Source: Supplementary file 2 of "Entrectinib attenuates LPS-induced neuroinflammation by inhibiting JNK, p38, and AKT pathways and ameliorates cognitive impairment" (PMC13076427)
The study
The authors treat cultured mouse microglia and mice with the inflammatory trigger LPS, with or without entrectinib, a TRK kinase inhibitor, and test inflammatory signalling, phagocytosis and memory.

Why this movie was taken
It belongs to the live-imaging phagocytosis assay in the BV2 mouse microglial cell line. Cells received LPS (200 ng/mL) or PBS for 30 min, then entrectinib (1 µM) or DMSO for 23.5 h. Alexa Fluor 488-conjugated Aβ1-42 (green; 250 nM in the assay, pre-incubated for 24 h at 37 °C) was added immediately before confocal imaging at 37 °C and 5% CO2. The file is one of three movies with no descriptive caption, so its treatment is not known; file order would suggest the untreated control, but this is unsure. Single panel: green fluorescence over a grey-blue image of the cells. The paper states 1 h of observation; the small printed clock is hard to read and seems not to match this. The scale bar is probably 10 µm (label hard to read).

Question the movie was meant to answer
Where is the Aβ1-42 signal relative to the cells, and does its amount or distribution change over the recording?

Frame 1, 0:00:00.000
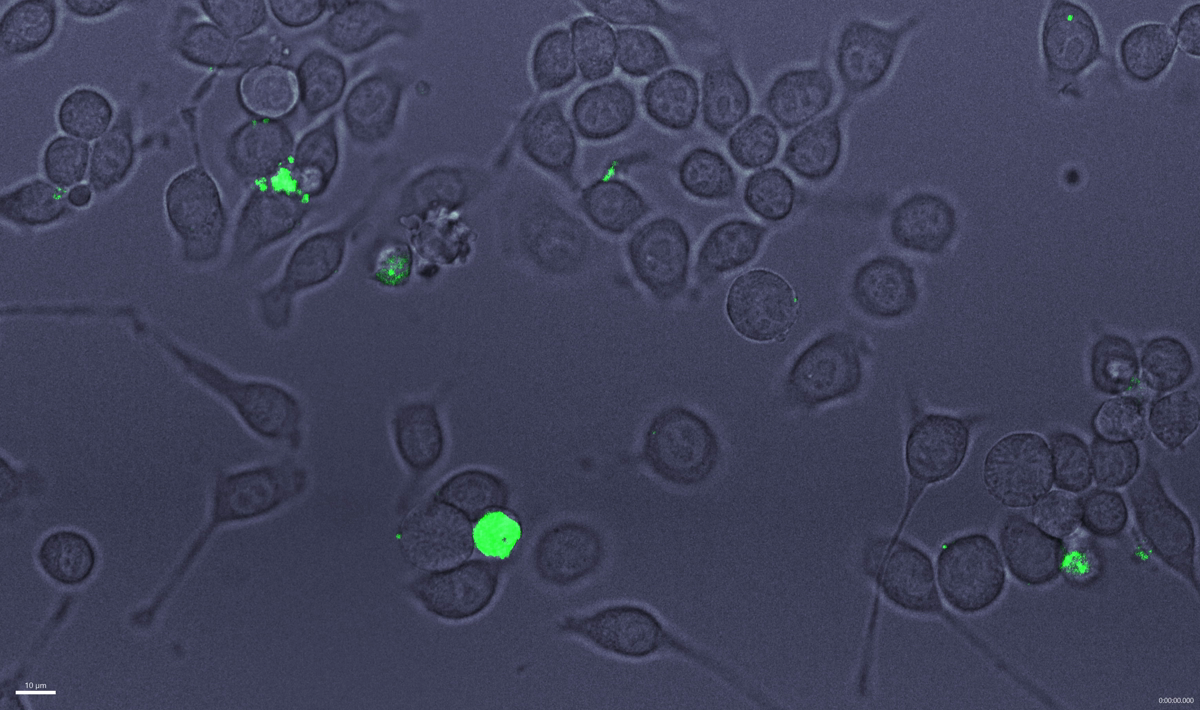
BV2 cells, an immortalised mouse microglial line, survey their surroundings and clear debris; here the cargo is fluorescent Aβ1-42, pre-incubated so that much of it has probably assembled into oligomers and fibrils. From other work, microglia bind such aggregates through scavenger receptors, CD36, TREM2 and TLRs, wrap them in actin-driven membrane and carry them to lysosomes, while small soluble species can enter by fluid uptake. LPS acting through TLR4, and entrectinib, could each shift this capacity; the assay asks how much Aβ the cells capture, and where it goes.

At the start, the culture mixes rounded cells, often clustered, with spindle cells extending long processes, a mixture that does not by itself reveal the treatment. Most cells carry no detectable Aβ. The peptide sits instead in a few places: a clump wedged between neighbouring cells, and small puncta at cell margins, which suggests adhesion more than established uptake. The strongest signal fills a compact round body pressed against a cell cluster, probably a dying, leaky cell that bound or admitted peptide, though a large aggregate is possible. A shrunken, granular cell beside a fragmented, apparently apoptotic corpse is also labelled. A single optical plane cannot separate surface-bound from internalised Aβ, so early binding is the safest reading.

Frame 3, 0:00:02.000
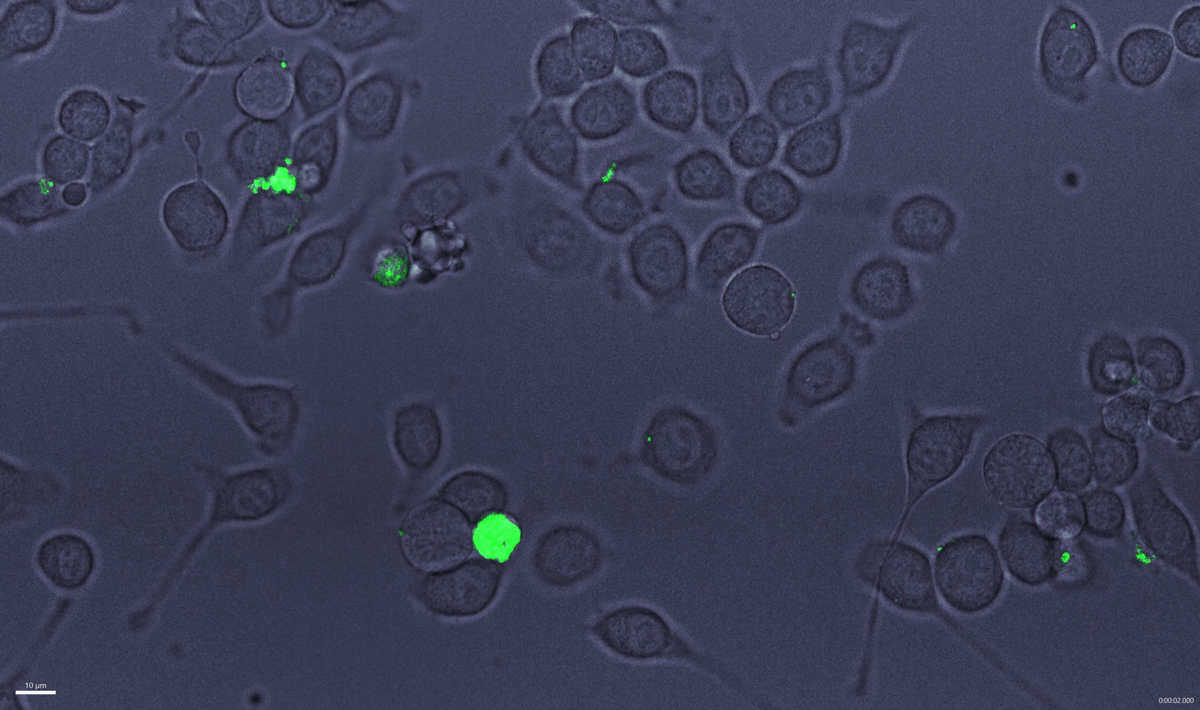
The BV2 cells are actively remodelling their surfaces, while the Aβ is being rearranged locally more than taken up across the population. One cell pushes a ruffled protrusion from its upper edge toward a neighbour, small at first and then broader, probably by branched-actin assembly. It carries no detectable Aβ, so this looks like motility or surveying, not cargo capture. Another rounds up as its long process shortens to a thin stalk with a bulbous tip. Such changes normally take minutes, so the printed seconds probably count frames.

Aβ on the pale body in the right-hand cluster shrinks early from a broad patch to one compact spot, while puncta beside the adjacent elongated cell become a brighter clump. Membrane could be gathering the aggregates, but loss from the focal plane is equally possible; degradation seems unlikely this quickly. The brilliant round body and the wedged clump persist, and most cells still lack signal.

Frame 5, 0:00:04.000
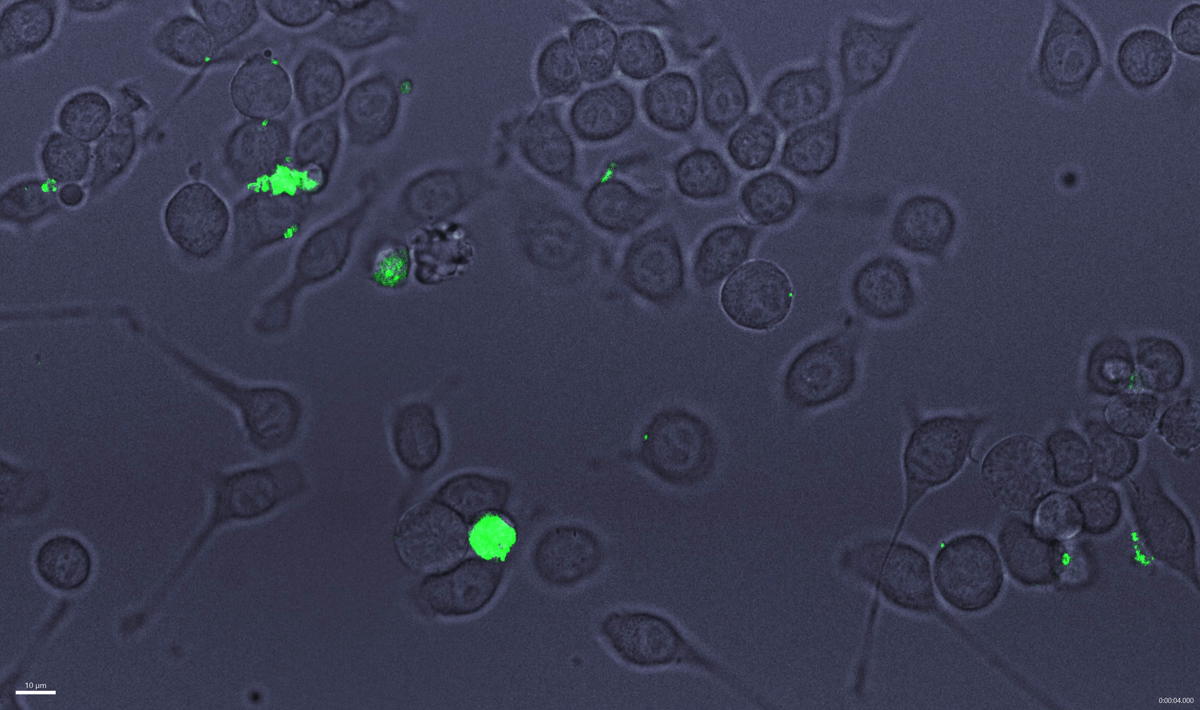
The BV2 cells in the upper-left cluster are gathering more Aβ at their contacts and margins, most likely as aggregates settle, stick and are drawn together by moving membrane. The wedged clump spreads along the cell junction until it reaches the small pale body beside it. On the cell below, a faint patch condenses into a bright spot, and new puncta appear on nearby cell edges. Beside the elongated cell on the right, Aβ lengthens into a string along the margin, again fitting surface capture better than delivery to lysosomes.

Binding is not all one-way: the single spot on the upper-right cell fades and disappears, through detachment or movement out of the focal plane. The ruffle seen earlier has withdrawn without cargo, supporting transient surveying, and the stalked cell has pulled its bulb nearly back to its body. The apoptotic corpse keeps rearranging its blebs yet stays unlabelled, so death alone does not guarantee Aβ binding. Most cells remain without detectable peptide.

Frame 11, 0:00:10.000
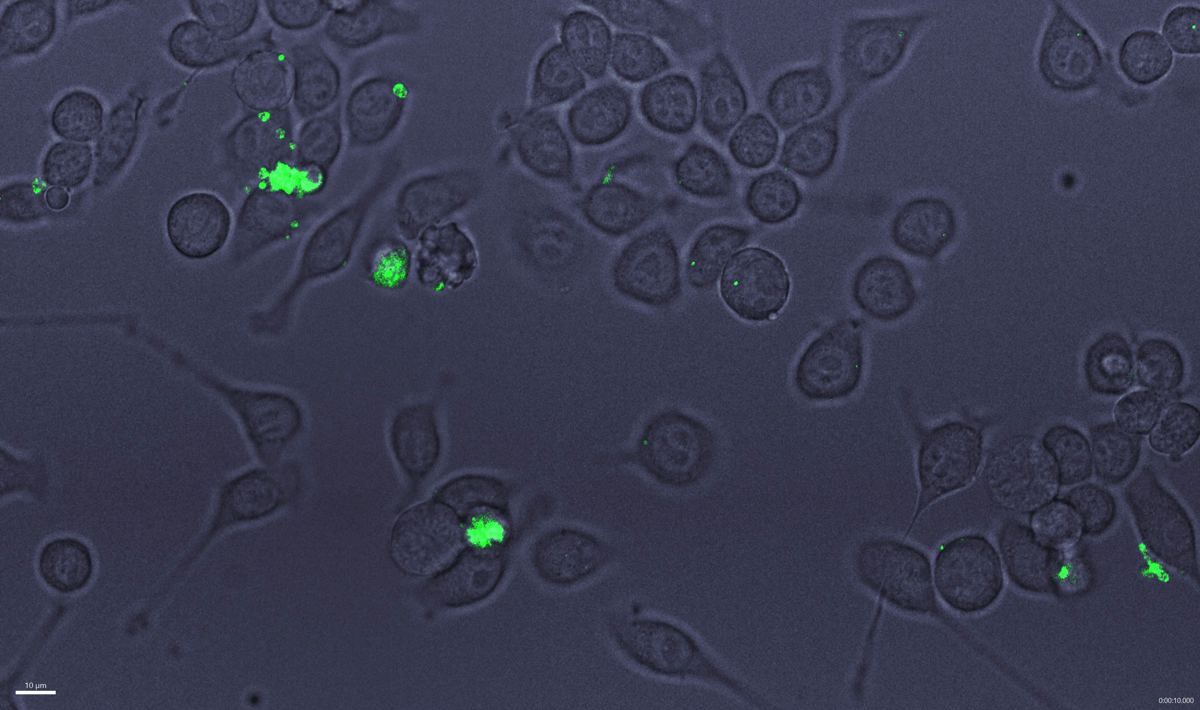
The BV2 cells are picking up Aβ more widely, though mostly as sparse puncta. Several previously unlabelled cells now carry a spot, and the large round cell below the central cluster has one within its outline rather than at its rim. That is compatible with early internalisation, but a particle on its upper surface would look the same. Around the wedged clump, more puncta dot nearby cells, while the elongated cell on the right has its Aβ string gathered into a thicker clump at one end, probably by membrane flow or continued sticking.

The brilliant body holds its disc at first, then its Aβ contracts in the later part of the interval to a ragged mass, exposing an unlabelled rim. Neighbours may be compacting or engulfing it, but rotation or focal drift could do the same, so this is not evidence of degradation. The shrunken cell does the opposite: its labelled area has risen smoothly to about three times its starting value, as expected of a dying, sticky body still binding peptide from the medium. The apoptotic corpse beside it becomes more compact and shows only a brief spot, then a larger one at its lower edge at 0:10, too late in the interval to tell whether it will stay.

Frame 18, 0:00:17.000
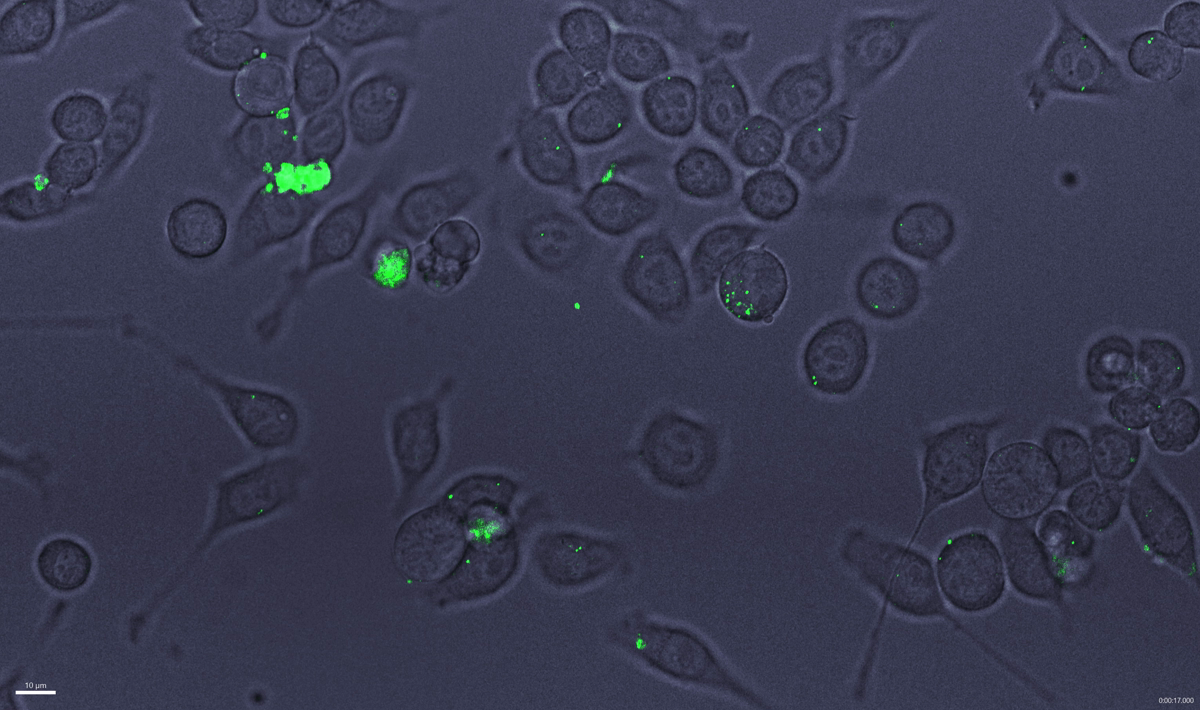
The BV2 population is now capturing Aβ broadly in small amounts. Many cells carry one or a few puncta, and the large round cell below the central cluster steadily builds a group on one side of its body. Repeated accumulation inside its outline strengthens the case for uptake into endosomes or phagosomes, though surface particles remain possible. The spindle cell at the bottom gains a spot at one end and keeps it.

Large deposits diverge. The wedged clump fills in over the small pale body, whereas the brilliant body's Aβ fades stepwise as puncta appear on its neighbours. They may be pulling pieces from it, but no transfer is visible and focal drift could contribute. The pale body in the right-hand cluster shows how strong that effect may be: its label swells about fivefold for a single frame near 0:14, then falls back, which movement through the focal plane explains more easily than binding and release. The right-hand elongated cell loses most of its clump within about two frames, suggesting detachment or defocus more than digestion.

The apoptotic corpse inflates a smooth bleb above granular remains, and its edge label fades to a barely visible trace.

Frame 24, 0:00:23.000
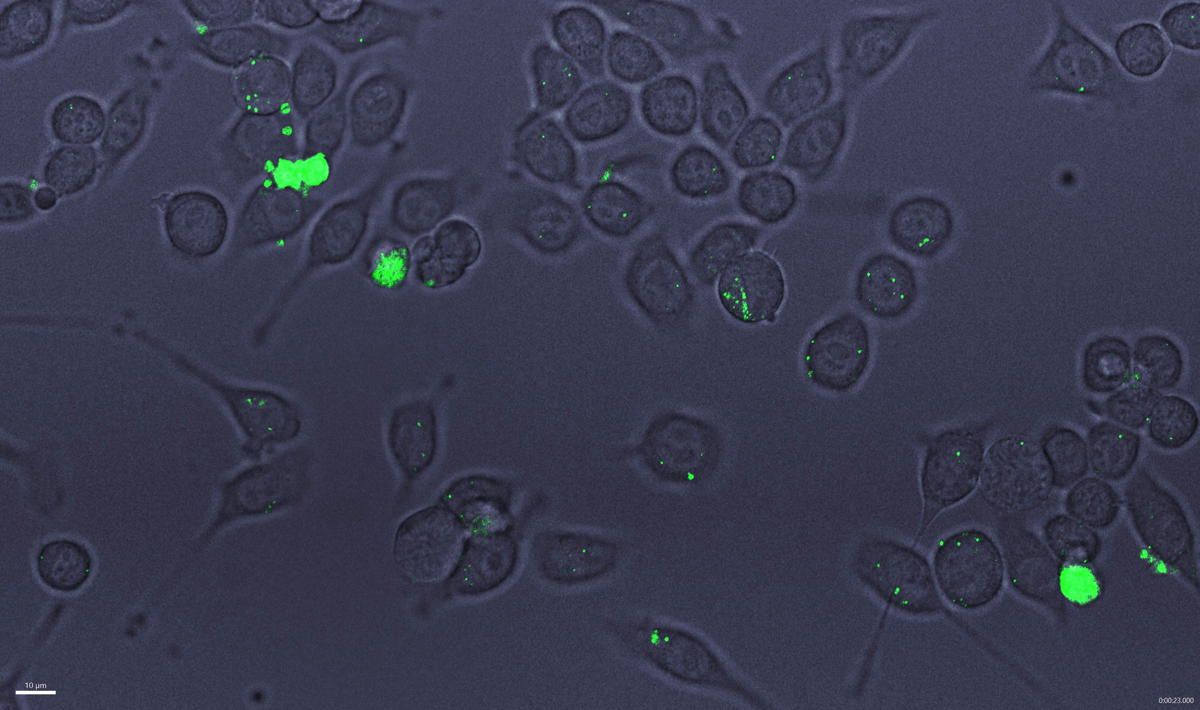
A body in the right-hand cluster, probably a dying cell, abruptly becomes loaded with Aβ. Its pale remnant carries only a faint, ragged patch at first; the label then jumps up from one side within a single frame, covers most of the body two frames later and is still spreading at 0:23. Membrane rupture that lets peptide bind internal contents would fit this coordinated filling better than piece-by-piece phagocytosis. The same body had flashed bright for one frame earlier, however, so labelled material turning into the focal plane is a serious alternative, and no viability dye decides. The first brilliant body's own Aβ has now dwindled to a faint trace, while a small spot returns at the lower edge of the corpse.

Intact cells meanwhile gain more puncta: the three round cells right of centre now carry several each, and the large round cell's spots line up as a streak. Puncta inside many outlines shift between frames, consistent with endosomal transport, though surface drift is possible. The right-hand elongated cell rebuilds Aβ clumps along the same margin, so its earlier loss was not digestion of a finite load; fresh binding or refocusing fits better.

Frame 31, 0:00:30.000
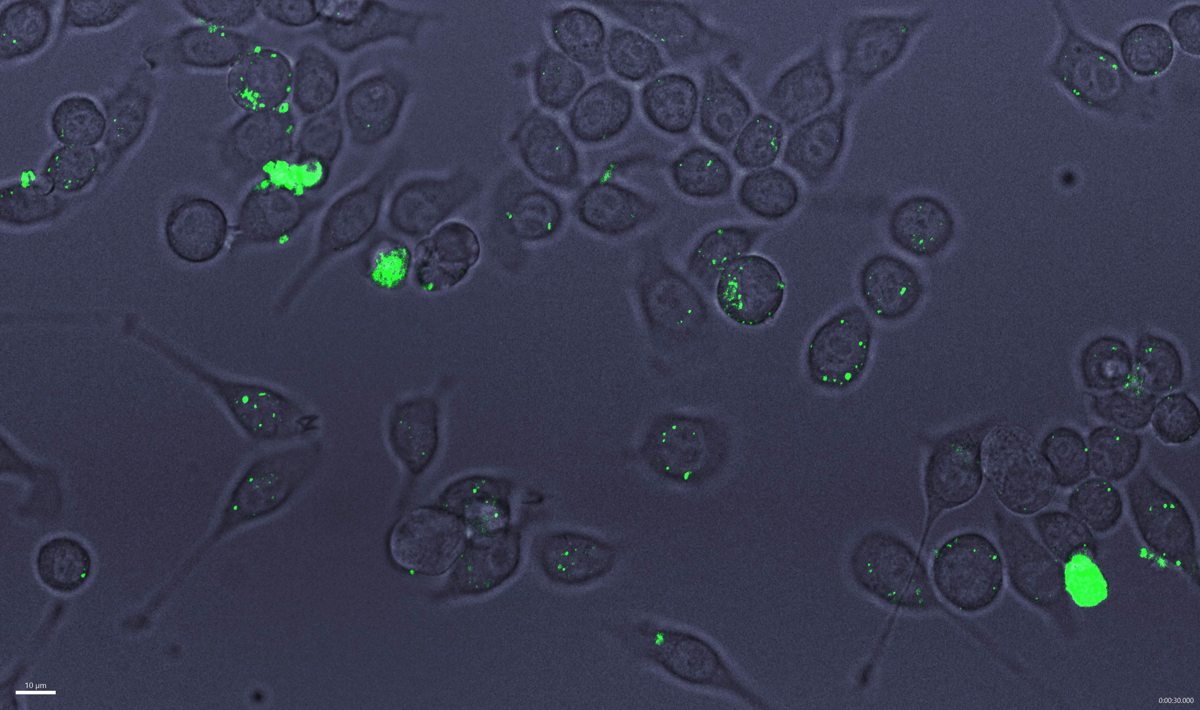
The BV2 cells are building a larger vesicle-like Aβ load: most intact cells now show several puncta where many had one or two. The number in focus flickers, but the gain holds in the round cells right of centre and in the round cell above the wedged clump, which gathers a dense group. The large round cell's streak regroups as a cluster. In several cells, puncta sit around the nuclear outline rather than only at the edge, favouring endosomes or phagosomes, although one plane cannot exclude surface particles.

The right-hand elongated cell gains spots within its body while keeping its margin clump, as expected if surface-held aggregates feed uptake, though no piece is seen crossing.

The saturated body enlarges early, then holds, consistent with a dying cell swelling or binding more peptide. The two large granular round cells, in the right-hand and lower central clusters, stay nearly unlabelled. They are about 17 µm across, with no clear nuclear outline and a radial inner texture, so they are probably rounded up in mitosis; by 0:30 the right-hand one elongates, as a cell does on entering anaphase. From other work, clathrin-mediated endocytosis shuts down in early mitosis because actin is held in the stiff cortex (PMC3924242), which would fit their low load. One spindle cell on the left ruffles at its tip, so surveying continues alongside uptake.

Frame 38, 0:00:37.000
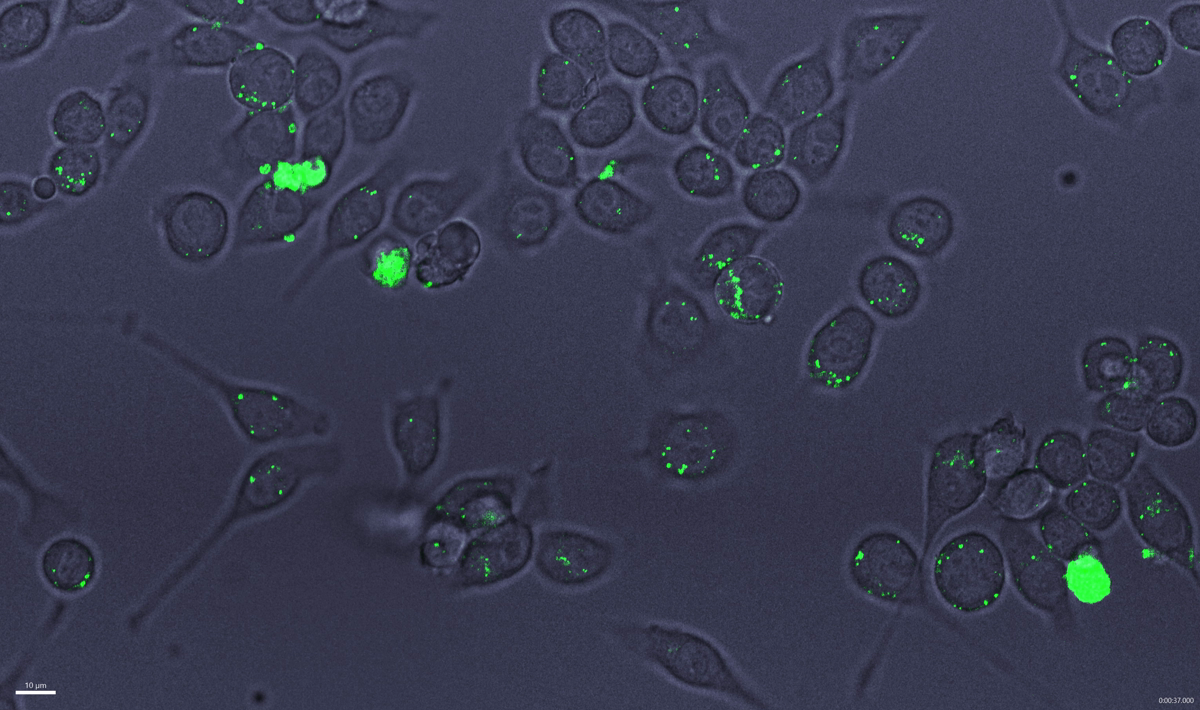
Two rounded, granular BV2 cells divide almost together, while their neighbours go on loading Aβ. In the right-hand cluster the elongated cell pinches across its middle into a figure-of-eight at about 0:31 and parts into two smaller bodies within about three frames. Its counterpart in the lower central cluster pinches a frame or two later; one daughter lifts out of focus while the other stays among its neighbours. The new daughters are ragged and blebbed, which can accompany either late cytokinesis or dying, but their origin from one furrowed cell makes division the better reading. They carry only a few puncta. In other cells clathrin-mediated endocytosis resumes in late anaphase (PMC3924242), so these daughters would have had little time to load. Division in so few frames also suits frames about a minute apart.

In the round cells right of centre, puncta multiply and group toward one pole, as expected if endosomes are transported together. The large round cell's cluster draws out into a dense column beside what looks like its nucleus, and the right-hand elongated cell holds more spots within its body as its margin clump thins, consistent with uptake from the surface. The bottom spindle cell loses its end spot, so some label still detaches or leaves focus.

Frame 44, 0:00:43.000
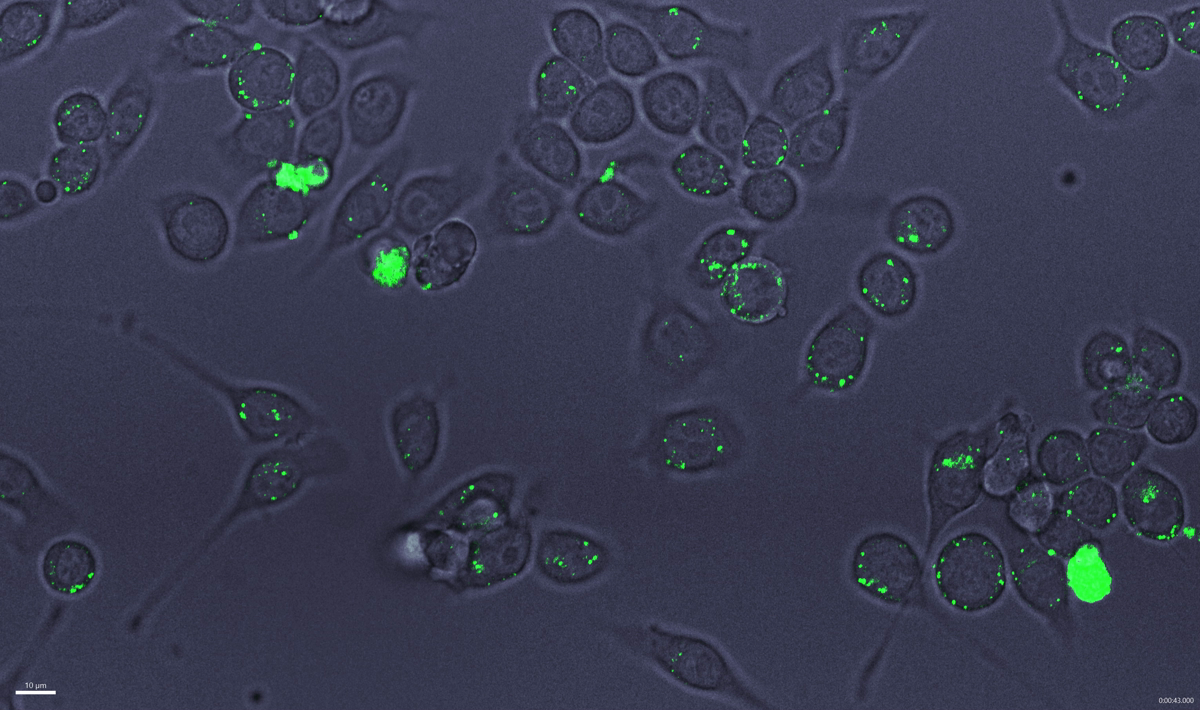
The BV2 cells are sorting their Aβ load as well as adding to it. In two cells of the right-hand cluster, scattered puncta gather into a dense patch beside the nucleus: the cell flanking the new daughters does so early and keeps it, and the elongated cell later, as it rounds up. Its margin clump persists, so surface binding continues. Juxtanuclear gathering is what dynein-driven transport of late endosomes and lysosomes would produce, making this the best support yet for internalisation, though no lysosomal marker confirms it.

Other cells distribute cargo differently. The large round cell's puncta extend from its column around the rest of the nuclear border, so the side that held about three-quarters of its label now holds about half. A nearby round cell keeps a peripheral ring, so rim vesicles and surface aggregates remain indistinguishable there.

The two daughters of the right-hand division lose much of their ragged blebbing, although the upper one keeps a bulb at one end as it elongates. The lower daughter holds a bright spot from about 0:38 and then several puncta, and the upper carries a few. They therefore seem to be living cells that capture Aβ soon after dividing. The saturated body remains full.

